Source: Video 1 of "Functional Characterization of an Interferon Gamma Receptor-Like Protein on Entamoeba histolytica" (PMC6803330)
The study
The authors ask whether exogenous human IFN-γ acts on live trophozoites of this parasitic amoeba (strain HM-1:IMSS) and alters behaviours linked to virulence, including migration.

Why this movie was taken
It is probably the control of a coverslip gradient assay. Trophozoites attach along one edge of a coverslip; an agarose strip at the opposite edge holds serum-free medium only (control) or medium with IFN-γ (Video 2, source at the top centre). Single panel, unstained living cells, described as phase-contrast video microscopy, with no fluorescent marker. The methods give 114 frames, 2 s apart, over about 4 min; this file has 108 frames. No clock or scale bar is visible in the two frames seen.

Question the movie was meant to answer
How do individual trophozoites move when the strip contains no IFN-γ, for comparison with the IFN-γ condition?

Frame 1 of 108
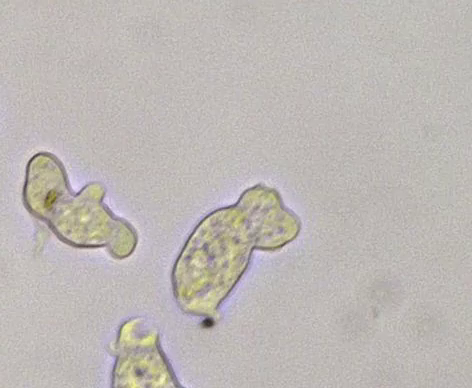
These are *Entamoeba histolytica* trophozoites, the motile, tissue-invading stage of the parasite, crawling on glass. Each has a granular, vacuole-rich endoplasm inside a clearer cortical layer. In other work, myosin II contracts the cortex and pressurises the cytoplasm; where membrane detaches from the cortex or the cortex weakens, fluid pushes out a bleb. Actin then rebuilds beneath it, and the bleb either retracts or fills with endoplasm and becomes the new front. The rear gathers into a uroid, where surface material collects. The assay asks where trophozoites put these protrusions, and whether they travel persistently, when the agarose strip probably holds medium alone, giving no IFN-γ cue.

The cells already look active rather than rounded. The smallest whole trophozoite has not settled on one front: it extends a broad lobe, a side bud and, at the opposite end, a smooth bulb nearly free of granules, as expected of a fresh bleb. Its dense inclusion is probably ingested material. Its larger neighbour appears more polarised, with a two-lobed end that granules have already entered and a tapered end touching a dark particle, probably the uroid. A third cell is only partly in view. One frame cannot establish direction of travel.

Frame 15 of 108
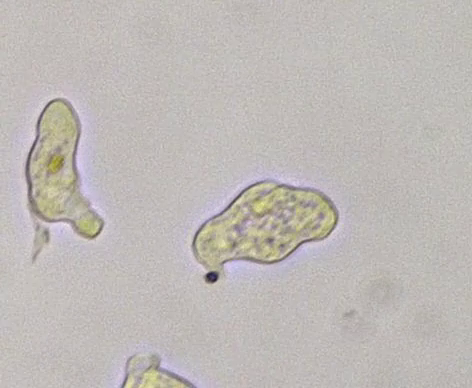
The small trophozoite resolves a contest between opposite fronts. Its clear bulb first lengthens and takes in some granules, then shrinks over roughly the last 15 s behind a pale, narrow neck while the opposite lobe advances. The dense inclusion is carried toward that winning lobe, so endoplasm is now moving that way. Probably myosin II contraction of a rebuilt cortex empties the losing protrusion, its pressure helping to drive the other; the side bud also crumples away.

The larger trophozoite keeps its front. A smooth, nearly clear bulge swells from one lobe, granules soon fill it, and the front narrows and moves on, fitting bleb expansion followed by endoplasmic flow. Its rear contracts forward, towing the dark particle on a short stalk, which strengthens the uroid reading.

The third trophozoite withdraws from view, its wrinkled visible end trailing and probably a uroid. These three cells head in different directions, as expected without a shared cue, though three are too few to show it.

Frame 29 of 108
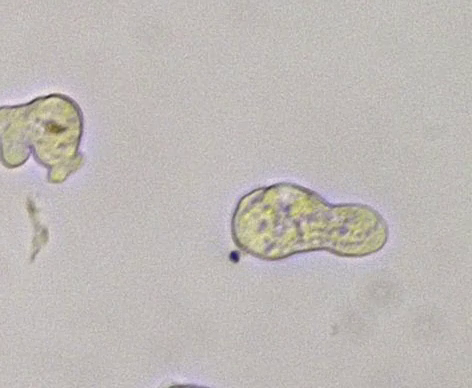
The small trophozoite turns without dismantling its polarity. The lobe that had won advances briefly, then stalls as a clear bleb breaks from its flank. Within about 20 s (taking 2 s per frame) the bleb swells, fills with granules and hooks back alongside the body, its outer side passing out of view. Cortex probably failed locally there and pressure vented sideways, so the earlier victory was short-lived. The defeated protrusion becomes a ragged, shrinking uroid, while the strand beside it stays put, either shed material or debris.

The larger trophozoite repeats its cycle on the same side, in two steps. A clear cap opens, tapers to a narrow tip over about 6 s, then that tip balloons abruptly. The granule-free bleb then pauses, with granules held at a sharp line across its base, probably the old cortex left behind. Granules cross over the next 10 s or so, and the front moves on. The rear contracts more steadily, drawing in its stalk with the particle still following.

Without a known cue, one cell persists while another veers, so direction seems to be reset bleb by bleb. The third has almost left.

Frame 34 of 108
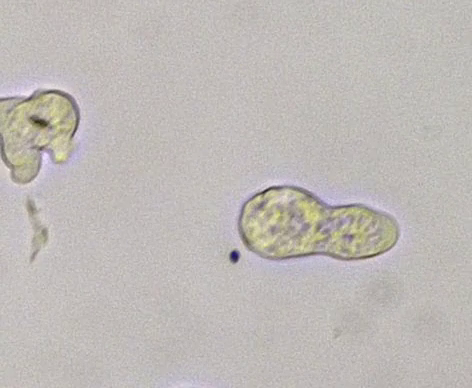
The small trophozoite commits to its turn by building a second bleb on the first. Endoplasm widens the base of the hooked lobe and partly fills the cleft beside it. Then, within the last 4 s or so, a nearly clear, narrower bleb bursts from the lobe's tip. The dense inclusion drifts toward this side and the ragged uroid shortens, so cytoplasm is now leaving the old body for the new front. Young cortex at the tip is probably the weakest point, which would favour the next bleb there.

The larger trophozoite shows that its front and rear need not move together. Its front stalls for about 6 s while the rear creeps forward, then within about 4 s a clear cap swells out and the granules rearrange into the front lobe. Pressure probably built until the front cortex yielded. The dark particle now stays put as the rounded rear moves off without a visible stalk, so it has probably detached, though a thin tether could remain.

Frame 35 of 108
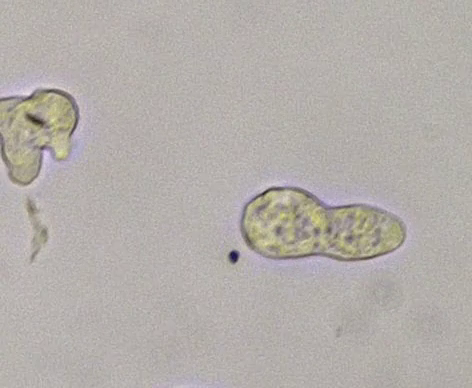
The larger trophozoite is still inflating its newest bleb. In about 2 s its front membrane advances two to three times as far as its rear. Granules in the front lobe barely move, although those in the rear body creep forward, so the clear cap lengthens and tapers while endoplasm crowds up behind. Fluid is therefore probably filling the tip faster than granular endoplasm can follow, perhaps because remnants of the old cortex still hold the granules back. The waist between the two lobes stays almost fixed relative to the glass, so the body is passing forward through it; a local ring of stiffer cortex or an adhesion there could explain this. The dark particle stays still as the rear draws away, which supports detachment.

The small trophozoite merges its tip bleb into the hooked lobe. The notch at the bleb's base smooths out while the tip hardly advances, so the base has probably widened as the old cortex gave way. The dense inclusion shifts slightly and turns, showing that the endoplasm is still moving.

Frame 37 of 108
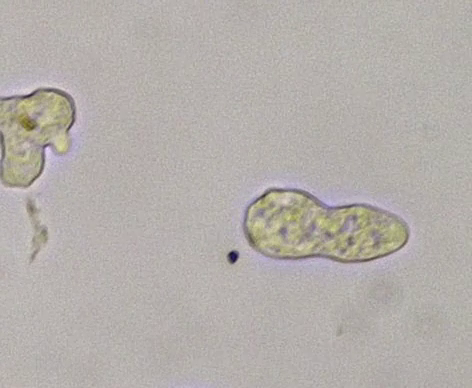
The small trophozoite now spreads its new front sideways instead of lengthening it. Over about 4 s the tip of the hooked lobe broadens and turns blunt while hardly advancing, and granular endoplasm moves further into its base. Pressure is probably widening the young cortex at its sides, although spreading onto the glass could look the same. Meanwhile the old body's rounded edge and its pale uroid stub both draw back slightly, and the dense inclusion shifts away from them. Cytoplasm is therefore probably still being redistributed from the old side to the new. The inclusion's altered darkness and outline fit tumbling or a focus change, not digestion.

The larger trophozoite passes from bleb expansion to filling. Its front slows after the first 2 s, granules advance into the clear cap, and the rear keeps creeping forward. That weakens the idea of lasting cortical remnants: any barrier is leaky or short-lived. The waist still holds its place on the glass, which fits a local anchor.

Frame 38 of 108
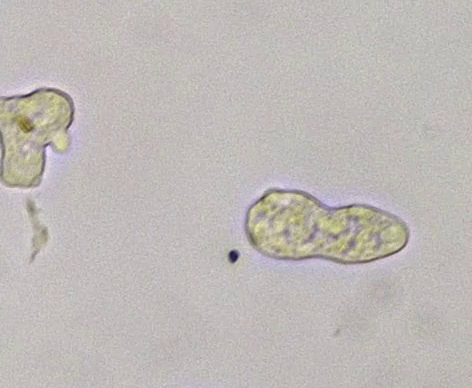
The larger trophozoite pauses between pushes. Over about 2 s its front membrane barely advances, while its rear makes at most a slight forward creep. Its granules shift only a little, leaving a small clear zone at the tip, so filling has slowed before finishing. A new actin cortex is probably stiffening the bleb membrane until pressure can break it again, but actin is unlabelled, and a brief drop in pressure would look similar.

The small trophozoite keeps moving cytoplasm toward its new side. Its dense inclusion drifts further from the old body's edge, toward the base of the hooked lobe, and that edge and the uroid stub draw in very slightly. The lobe's tip flattens and gains a corner without advancing, which fits uneven attachment or cortical resistance there. Internal flow can therefore continue while the leading edge stands still.

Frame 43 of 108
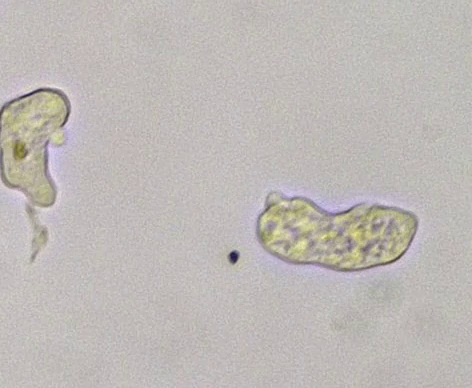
The small trophozoite restarts its stalled lobe from the corner noted before. Over about 10 s, a narrower, granule-poor protrusion pushes steadily from that corner, while the dense inclusion passes from the old body into the lobe. The far side of the old body draws into view and the uroid stub shrinks, so the turn is now a whole-cell commitment. The corner was probably a weak point in young cortex, with contraction behind it supplying the pressure, though neither is seen directly.

The larger trophozoite widens its front rather than lengthening it. A clear cap opens on the notched flank, granules fill it within a few seconds, and the leading point then shifts to that side while the rear keeps pace. A small clear knob also grows on the rear lobe, either a minor bleb or membrane gathering at the uroid. The waist now widens slightly: its notch creeps forward as the opposite side flattens, weakening the idea of a stiff ring or fixed anchor.

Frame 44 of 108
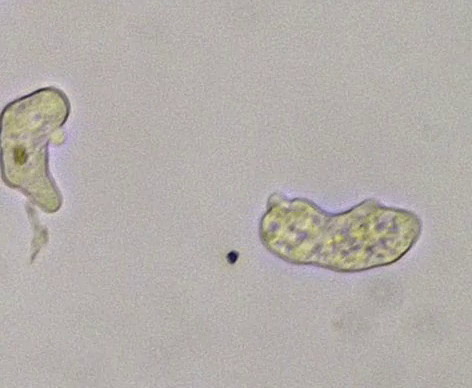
The small trophozoite keeps driving its new front. In about 2 s the narrow, granule-poor protrusion lengthens and leans further away from the old body, while the dense inclusion follows about two-thirds as far. The old body's rounded edge and the uroid stub hardly move, so this push probably draws mainly on cytoplasm already in the lobe, or on contraction along an edge out of view. Extension from the same tip fits soft young cortex there.

The larger trophozoite bulges sideways again: a small, nearly clear bleb swells on the notched flank of its front lobe, while the leading point gains only slightly and the rear creeps forward about as much. The notch looks deeper because the flank beside it rises, not because the waist constricts, so a contracting ring is not needed to explain it. Pressure is probably escaping where the cortex recently opened. The knob on the rear lobe is carried along without obvious growth, which favours uroid membrane over an expanding bleb.

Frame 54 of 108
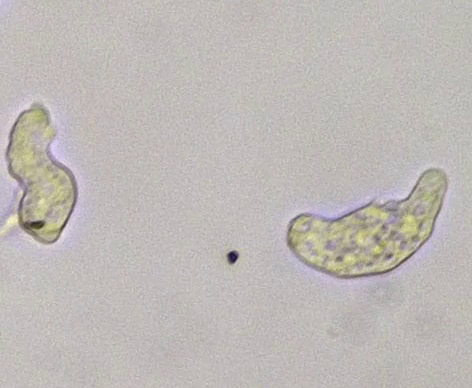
The small trophozoite turns its narrow protrusion into its main front. The protrusion lengthens slowly at first, then its tip stalls for about 4 s while the lobe widens. Over about 10 s the dense inclusion speeds up and runs from the lobe's base to its tip, so endoplasm floods in and the lobe balloons before its edge moves on. The old body narrows and wrinkles into a new, roughened uroid, so its contraction probably drives this flow. A clear cap finally pushes past the inclusion, restarting the cycle. The inclusion turns into a thin dark bar, fitting a flat object seen edge-on and supporting tumbling. The strand swings and changes focus as the lobe reaches it, so it is not firmly fixed to the glass.

The larger trophozoite also turns. A slender, granule-poor protrusion grows steadily from its front toward the notched side, while the nearby flank bleb crumples and the body bends into a crescent. Its rear keeps advancing, and the rear knob disappears, so a minor bleb now seems at least as likely as uroid membrane. This cell's persistence was therefore temporary, as expected without a steady cue.

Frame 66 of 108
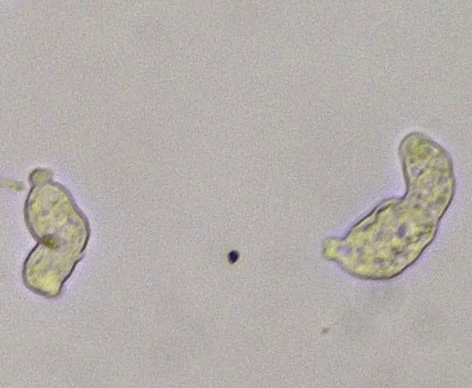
Both trophozoites now sharpen their polarity into one main front and one pinched uroid, and their fronts point in nearly opposite directions, as expected without a shared cue.

The small cell steers by successive blebs. Its cap first grows away from the dense inclusion. A clear bleb then opens on the inclusion's side, swells within about 4 s and fills with granules over the next 8 s or so. The wrinkled rear shrinks to a knob and advances slightly farther than the front, fitting contraction that drives cytoplasm forward. The inclusion lags at the cleft between body and new lobe, moving less than half as far as the membrane while endoplasm passes it, so it is no longer a reliable flow tracer; it may be caught against the cortex. The strand slides back along the body as the cell passes. A narrow gap then separates them, yet the strand's near end drifts the same way as the rear, so a fine unseen tether is possible.

The larger cell fills its slender protrusion with granules, thickening it and curving further around. A flank bleb reappears, then shrinks and wrinkles, probably as cortex re-forms and contracts. Its rounded rear narrows into a persistent knob, supporting uroid formation.

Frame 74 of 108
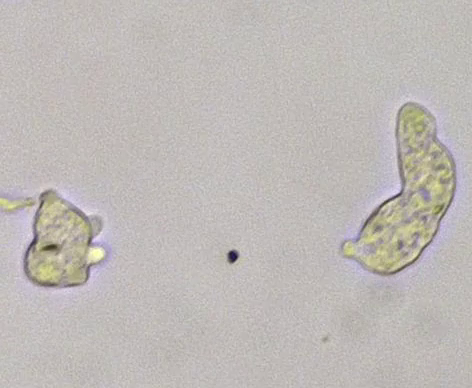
The small trophozoite loses its single front and vents pressure through its flank. Its rear keeps contracting forward, but the leading edge stalls and draws back slightly, so the cell becomes shorter and wider. Three protrusions then open in turn along one side, each nearer the rear. The first fills with granules within about 10 s and becomes a blunt shoulder. The second swells abruptly into a bright, smooth bulb, perhaps lifted off the glass, and a pale, granule-free bleb follows within the last 4 s. Contraction probably outpaces the resisting front, so weak flank cortex yields. Whether any of these becomes the new front is still open.

The strand keeps pace with the uroid across the same narrow gap while the free dark particle stays put, so a tether now looks probable rather than merely possible.

The larger trophozoite stays polarised. A narrow clear cap extends and fills with granules over about 14 s, the knobbed uroid follows, and the wrinkled flank smooths. The inner bend stays nearly fixed as the cell moves past, reviving the possibility of a local anchor.

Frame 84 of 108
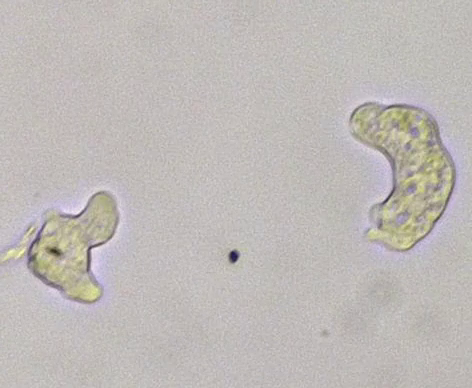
The small trophozoite settles into a two-way contest, with its most recent bleb gaining the lead. The bright bulb shrinks away within about 14 s. The shoulder lengthens during the first 10 s, then stalls. The pale bleb next to the old uroid grows slowly, stays nearly clear for about 12 s, then takes in granules and surges in the last few seconds. The stalled former front withdraws, so contraction there probably feeds the new lobes. The uroid's knob itself stays closed; it is the flank beside it that opens, so cortex next to a recently contracted rear can still yield, and the cell is turning back without a known cue.

The larger trophozoite tightens its curve: its tip balloons within about 4 s, fills and pauses, then a new bleb opens toward the inner side. A second bleb near the uroid stays clear for at least 10 s, with granules held behind a sharp boundary. Cortical remnants may therefore last longer at the rear than at the front, although weak local pressure could also explain it. The inner bend softens into an arc, weakening the anchor idea.

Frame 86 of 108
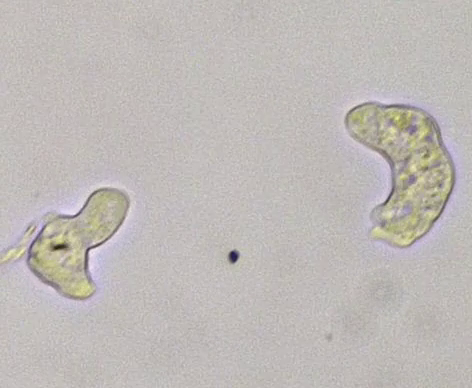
The small trophozoite tips its contest toward the leading lobe. Over about 4 s this lobe lengthens and broadens, while the rival lobe shortens and the far edge of the body stays almost still. Granules fill the lobe nearly to its tip as it grows, so the front now expands and fills together, without the long clear-cap phase seen earlier. The path from the body is probably open, with little old cortex in the way. The dense inclusion turns and shifts slightly toward the lobe's base, fitting flow out of the old body, although its tumbling keeps it a weak tracer. Contraction of the rival lobe probably supplies some of that cytoplasm.

The larger trophozoite advances modestly with its curve intact. Its newest front bleb takes in granules and its basal notch smooths, while the uroid draws forward by a similar amount. The pale bleb near the uroid persists, still largely granule-free, so that region probably receives little of the forward flow.

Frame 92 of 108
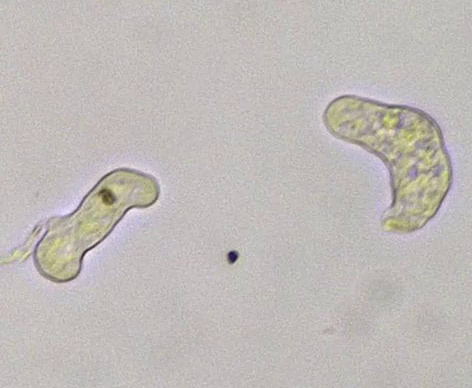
The small trophozoite resolves its contest: the lobe that opened beside the old uroid becomes its single front, and the rival empties into a smooth, rounded end. Over about 12 s the dense inclusion is carried from the old body into the lobe, fastest as it crosses the neck, so bulk endoplasm is crossing too and the inclusion is again useful as a flow tracer. As it turns, it shows a flat, angular face, supporting the edge-on explanation. The far end barely advances, so the rival lobe's collapse probably supplies much of this cytoplasm. After about 6 s the tip stops extending straight and bulges to one side, filling with granules as it grows. Cortex there has probably yielded sideways, so the cell is already veering again.

The larger trophozoite pauses briefly, then pushes a granule-filled front outward, away from its inner bend, so its curve no longer tightens. The uroid follows, and the pale bleb beside it shrinks away without becoming a front, probably retracted by re-formed cortex. Blebs near the uroid can therefore have opposite fates in these two cells.

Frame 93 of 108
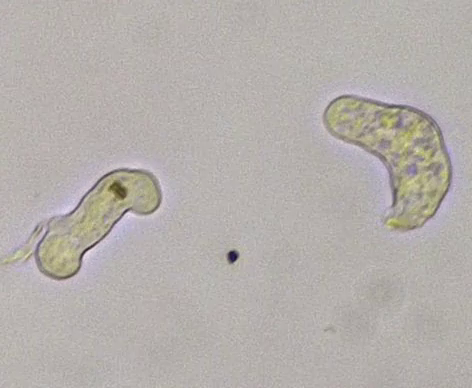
The small trophozoite keeps veering as its tip swells further to the same side. In about 2 s the bulge broadens and its basal notch deepens, while the straight outer side of the lobe barely moves. Endoplasm outruns the membrane: the dense inclusion travels roughly twice as far toward the tip as the leading edge advances, turning to show its flat, bar-like profile. The old rear draws in only slightly and rounds into a knob behind a slight waist. Its contraction probably supplies part of this flow, but fluid may also be circulating within the lobe. The bulge holds fine granules almost from the start, so little old cortex seems to block its base.

The larger trophozoite pauses at its front. Its tip and outer curve stay put while granules shift inside and the uroid creeps in slightly, roughening at its edge. Rear contraction therefore need not produce immediate advance; the front cortex probably still resists.

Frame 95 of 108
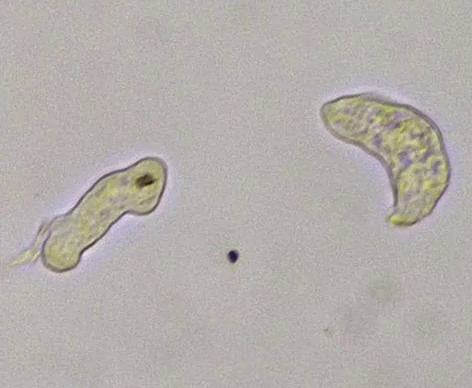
The small trophozoite abandons its sideways veer and steers back toward the long axis of its body. Over the first 2 s the dense inclusion moves quickly into the swollen tip, about twice as far as the membrane advances. Over the next 2 s the inclusion slows to roughly the pace of the edge, and the lobe's previously static outer side bulges forward, leaving a shallow notch behind it, while the side bulge stops growing. Incoming endoplasm probably pressed on that outer cortex until it yielded, so the veer I described was brief. The rear knob shrinks and advances a little over half as far as the front, so contraction may supply part of the flow while the cell lengthens. The strand follows it, supporting a tether.

The larger trophozoite ends its pause by expanding its outer flank. After about 2 s of near-stillness, the shallow dip behind its front fills into a convex, mostly granular bulge, while the tip tapers and gains only slightly. The uroid draws in a little. Pressure has probably found softer cortex beside the tip, although slight lifting from the glass could contribute.

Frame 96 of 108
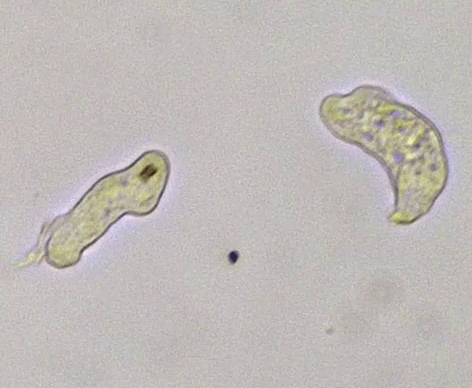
The larger trophozoite vents pressure through the flank it had begun to expand. Within about 2 s a pale, granule-poor bleb rises on the outer side, just behind the tip, while the tip itself barely advances. The notch between them stays about where the membrane already was, so it comes from the flank rising, not from constriction. Granules lag at the bleb's base, which fits fluid entering first through locally failed or detached cortex, and supports the softer-cortex reading over simple lifting. The uroid creeps in only slightly, so this push probably uses pressure already present. Whether the bleb becomes the front is still open.

The small trophozoite confirms its return toward its long axis. The tip now lengthens and narrows while the former side bulge stays fixed. The dense inclusion moves somewhat farther than the leading edge, so endoplasm is still flowing into it. The rear, with the strand following, advances almost as far as the front, again fitting rear contraction.

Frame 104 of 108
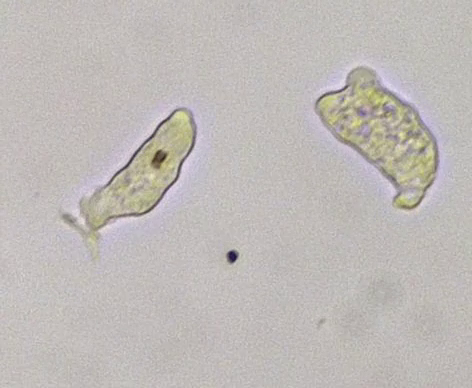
The small trophozoite settles into one polarised axis, its front and rear covering about the same distance over roughly 16 s. The front pauses briefly midway, then a small corner bulge gives way to a narrower, granule-poor tip. The rear advances more steadily, its smooth knob becoming a wrinkled uroid that swings the strand around, consistent with contraction there. The former side bulge stays nearly fixed on the glass as the body shortens behind it, perhaps marking an adhesion. The dense inclusion slows almost to a stop and falls behind the tip, so it again ceases to be a reliable flow tracer.

The larger trophozoite's flank bleb fills with granules within about 2 s, becoming a broad shoulder rather than a separate front. After a pause, a clear, round bleb breaks from that shoulder, with granules held at its base, while the old tip blunts and draws back slightly. The rear pulls in behind a pinched, pale neck and the inner bend straightens. Rear contraction probably raises pressure that the old tip resists and the recently rebuilt flank does not.

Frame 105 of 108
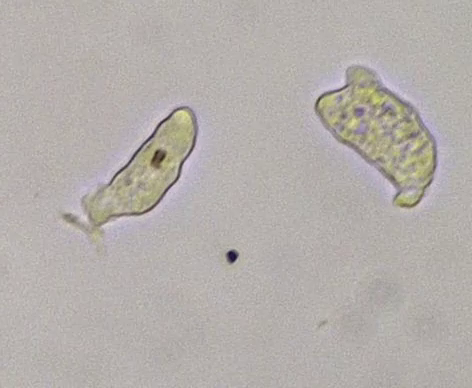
The larger trophozoite's newest bleb goes from swelling to filling. In about 2 s its membrane gains very little and its round dome becomes lopsided, with a corner toward the old tip, while granules cross the line that held them at its base. The barrier there was therefore short-lived, as at earlier fronts. The loss of roundness suggests that new cortex is already resisting unevenly, although attachment to the glass could do the same. The old tip stays put and the pinched uroid creeps in slightly, so the bleb is gaining endoplasm but has not yet become the front.

The small trophozoite's rear moves about twice as far as its front, with the strand following. The cell shortens slightly and its tip rounds and broadens, fitting rear contraction against a front that yields only a little. The dense inclusion turns almost in place, so it still says little about bulk flow.

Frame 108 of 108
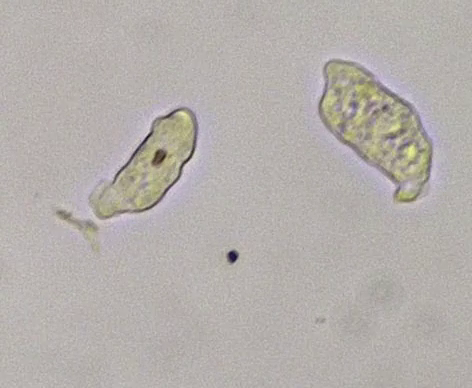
The larger trophozoite makes its newest bleb the front. After about 2 s of near-stillness, the bleb's base widens toward the old tip and granules enter it. Over the next 2 s it extends to a blunt corner, granular almost to its edge, while the old tip rounds into a shoulder. The basal cortex has probably yielded, letting endoplasm follow the fluid. The pinched uroid creeps in only slightly, so redistribution from the old tip may contribute.

The small trophozoite's rear draws in while its tip stays put, then a small, clear bulge opens beside the tip in the last 2 s. Pressure has probably found softer cortex there. The strand no longer follows, and a gap opens behind the rear, so the tether has probably stretched or released.

Both cells end with fronts converging toward the same side of the field. That tempers the reading that they share no heading, but if the strip holds medium alone, as is probable, chance is the simplest explanation: each reached this heading through its own sequence of bleb-led turns, and two cells cannot settle it.

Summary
*Entamoeba histolytica* trophozoites crawl by repeated blebbing. Clear fluid swells a protrusion, granular endoplasm fills it, and the rear draws in as a uroid. Pressure gradients that fill growing protrusions, with force from an actomyosin-rich rear, are known for this amoeba on uncoated glass [PMC11302856], but nothing is labelled here. Times assume 2 s per frame.

The small cell turned repeatedly. It abandoned one front by 28 s, veered through a flank bleb by 56 s, and had a new main front by 106 s. By 130 s that front pointed nearly opposite to the larger cell's. It stalled by 146 s, opened three side protrusions, and by 182 s advanced through the lobe beside its old uroid. After a brief veer it held one axis from about 190 s.

The larger cell kept one heading until about 84 s, then curved progressively from about 106 s. From 190 s a flank bleb and its successor redirected the front, while a pinched uroid followed. A third cell had almost left by 56 s. The film ends at 214 s.

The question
The movie answers it for two cells: they move by persistent runs broken by bleb-led turns. The small cell covered about 2.5 of its own lengths but ended only about 0.6 of a length from its start (approximate, because it was partly out of view for a while). The larger covered about 1.7 lengths and ended about 1.2 away. This fits the authors' description of Video 1, without IFN-γ, as erratic movement over short distances, and other work in which unstimulated trophozoites migrated poorly and without direction [PMC6117912].

At frames 93–108 both fronts converge toward top centre, where the source sits in Video 2. So brief convergence of two cells is weak evidence for attraction, provided this is the control, as file order and the loop of the small cell suggest. In the companion movie, probably Video 2, two of the three cells first in view reach the top, often in contact with each other. One of them first moved away from the top, and the third left by the bottom. That difference is in the direction the authors claim, but a few cells, some touching, cannot establish it.

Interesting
1. The small cell made a front from the flank beside its old uroid (frames 74–92), while the pinched knob itself never opened; the larger cell's uroid-side bleb shrank away (84–92). Polarity can therefore reverse without the uroid tip becoming a front, perhaps depending on cortical strength or competing fronts. I am confident of the fates, not the cause. Live actin and myosin II reporters, with local myosin inhibition, would test it.

2. Granules paused at some bleb bases for 2 s to over 10 s but entered others almost at once (29, 84, 93, 105). Remnant cortex may act as a temporary sieve; low pressure is an alternative. I am moderately sure of the delays. Imaging actin with tracer beads of different sizes would test it.

3. A strand followed the small cell's uroid across a narrow gap from about frame 61, then stopped following as the gap widened (107–108). It could be shed uroid material on an elastic membrane tether, since this amoeba discards capped surface membrane from its uroid [PMC3071361], or debris that stuck. I am fairly sure of the linked movement, unsure of its nature. Membrane or surface-lectin labelling would distinguish them.

